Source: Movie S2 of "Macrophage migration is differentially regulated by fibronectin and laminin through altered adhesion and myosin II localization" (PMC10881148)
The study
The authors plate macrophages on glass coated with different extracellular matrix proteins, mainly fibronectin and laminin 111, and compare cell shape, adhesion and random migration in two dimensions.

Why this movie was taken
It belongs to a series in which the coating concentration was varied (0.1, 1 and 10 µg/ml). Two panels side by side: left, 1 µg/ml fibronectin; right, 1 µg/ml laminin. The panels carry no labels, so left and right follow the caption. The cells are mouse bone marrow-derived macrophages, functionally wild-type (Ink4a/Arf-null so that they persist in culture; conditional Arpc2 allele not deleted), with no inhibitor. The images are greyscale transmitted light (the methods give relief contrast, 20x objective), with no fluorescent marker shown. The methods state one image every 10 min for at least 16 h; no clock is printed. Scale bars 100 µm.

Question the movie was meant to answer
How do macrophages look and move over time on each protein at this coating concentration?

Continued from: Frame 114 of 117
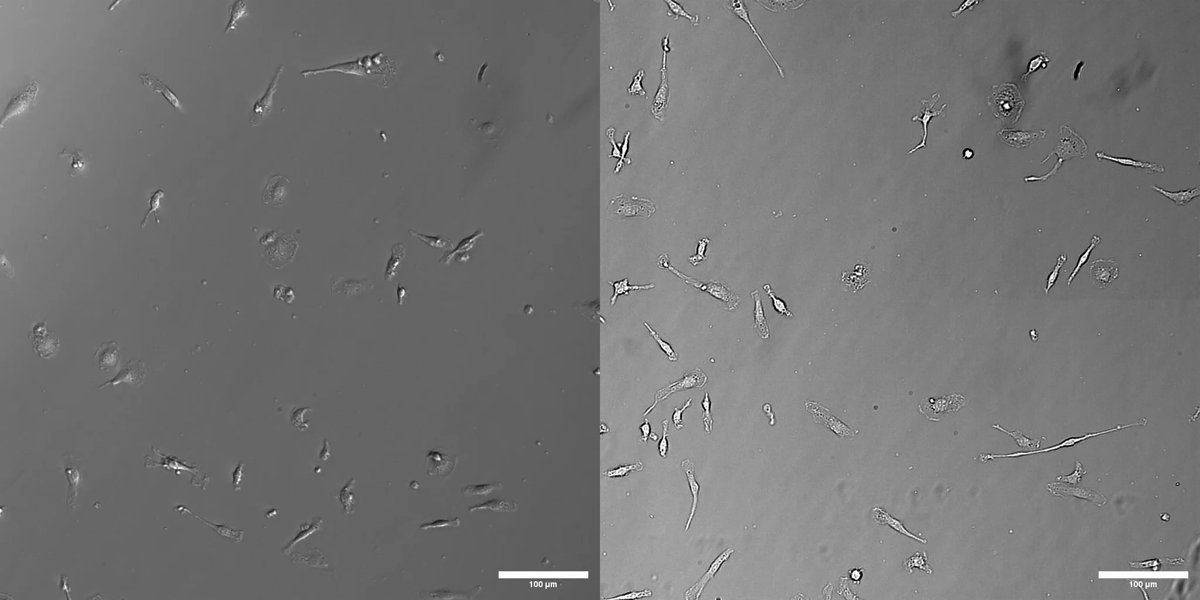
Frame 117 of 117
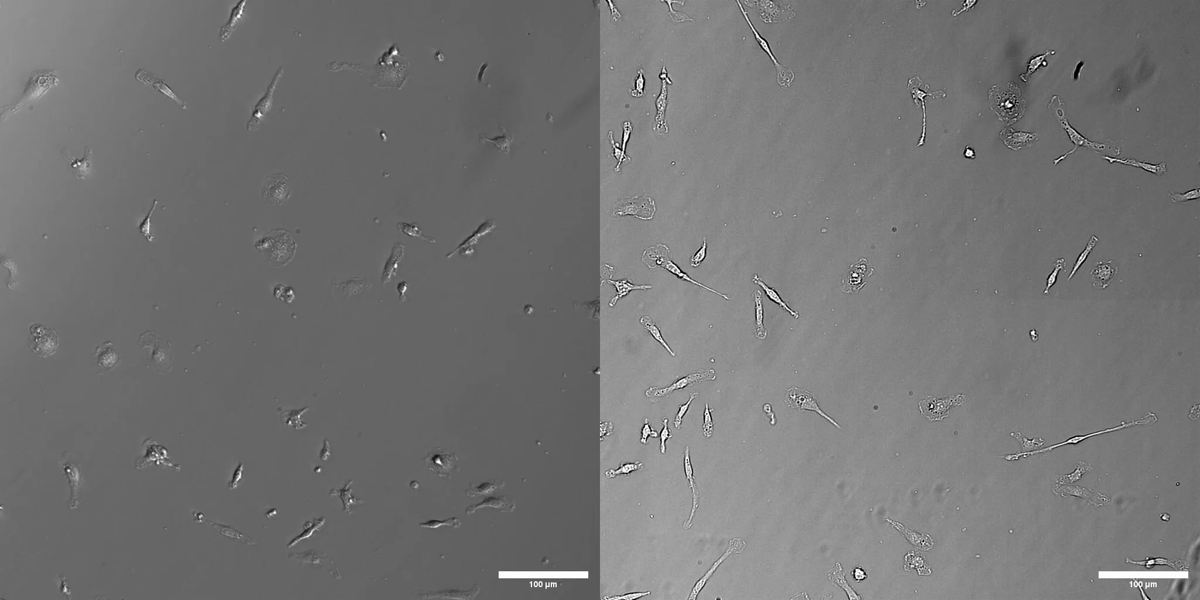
Front and rear can swap without the cell letting go. Two laminin macrophages reverse within 30 min: each body slides roughly 50 µm along what had been its thin process, whose tip opens into a small fan while the vacated end thins. A thin process is therefore not committed to being a tail; probably Rac-Arp2/3 activity restarts at its anchored tip while myosin pulls the body toward it. A small fibronectin spindle reverses similarly, over a shorter distance.

The longest laminin macrophage pulls its rear in by about 30 µm, while body and front gain only about 12 µm. A branched laminin neighbour settles on one fan and one tail, whereas a fan-fronted one elongates into three processes. On fibronectin, the cell beside the stationary disc stretches its tail, then loses it within 20 min and flattens.

By the end, both proteins support repeated repolarisation and travel, with long, slender cells more conspicuous on laminin; ranking speeds still needs tracking.

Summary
Macrophages migrate here by pushing out a front, pulling the body along and detaching the rear. Integrins, Arp2/3-built actin and myosin II probably do this work, though none is labelled. In other work, macrophages lacking RhoA and RhoB fail to retract their tails (PMC4848558), but in CHO cells myosin II matters much less on laminin than on fibronectin (PMC3391238), so the same cause on both proteins is not established. The recording spans about 18 h, because every fifteenth frame repeats its predecessor. The cells were already attached and polarised at 0 h: mixed spindles and ruffled cells on fibronectin, mostly slender two- or three-process cells on laminin. By about 3 h cells travelled on both proteins, and by 5.5 h they were resolving competing ends into a new axis. Around 7 h sheet and spindle proved interchangeable. By 10 h a fibronectin macrophage had drawn a long tail from a fixed rear point. The longest laminin cell peaked at about 330 µm, near 4 h 20 min and again just before 13 h. Its rear slipped abruptly at about 13 h, held again, then shortened to leave the cell about 170 µm long at 18 h. Cells on both proteins reversed polarity, and rounded cells on both divided and respread, from the first hours onward.

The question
Partly answered. At 1 µg/ml both proteins support adhesion, repeated repolarisation and travel. At the start, long cells were almost as common on fibronectin as on laminin: by rough hand measurement, 9 and 11 cells exceeded 80 µm. By frame 117 the difference was clear, 1 against 6, with fibronectin cells mostly short spindles, compact cells and flat discs and laminin cells still often slender with small bodies. The difference remains one of degree: a fibronectin cell trails a long tail in frame 65, while laminin has fan-fronted cells in frame 117. Speed and persistence cannot be ranked without tracking. One field per protein, unequal cell numbers and different contrast limit the comparison, and concentration dependence needs the other movies; in the companion recording at 10 µg/ml laminin, many cells end compact and round rather than long.

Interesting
1. The longest laminin macrophage shuttles along one line: its body moves roughly 160 µm one way by frame 37, then back past its start by frame 85. Anchored tips may confine it, or it may follow deposited matrix or a surface defect. The shuttling is clear; the cause is a guess. Test by cutting one tip with a laser and staining the track for matrix and integrins.

2. Long cells become scarcer on both proteins between frames 1 and 117, most sharply on fibronectin. Division contributes: at least three fibronectin spindles, two of them about 100 µm or longer, rounded up and gave pairs of short daughters in the first five hours. Macrophages may also be secreting fibronectin, remodelling the coating or adapting. Division is seen; its share of the change is unknown. Test by measuring lengths by lineage, staining the matrix over time, and using fibronectin-null cells.

3. A fibronectin macrophage picks up refractile bodies just before 10 h and still carries them at the end, over eight hours later, through two reversals of polarity. It may have engulfed or merely bound dying cells; transport is fairly sure, uptake is not. A pH-sensitive dye on apoptotic targets would distinguish these and show whether cargo alters migration.

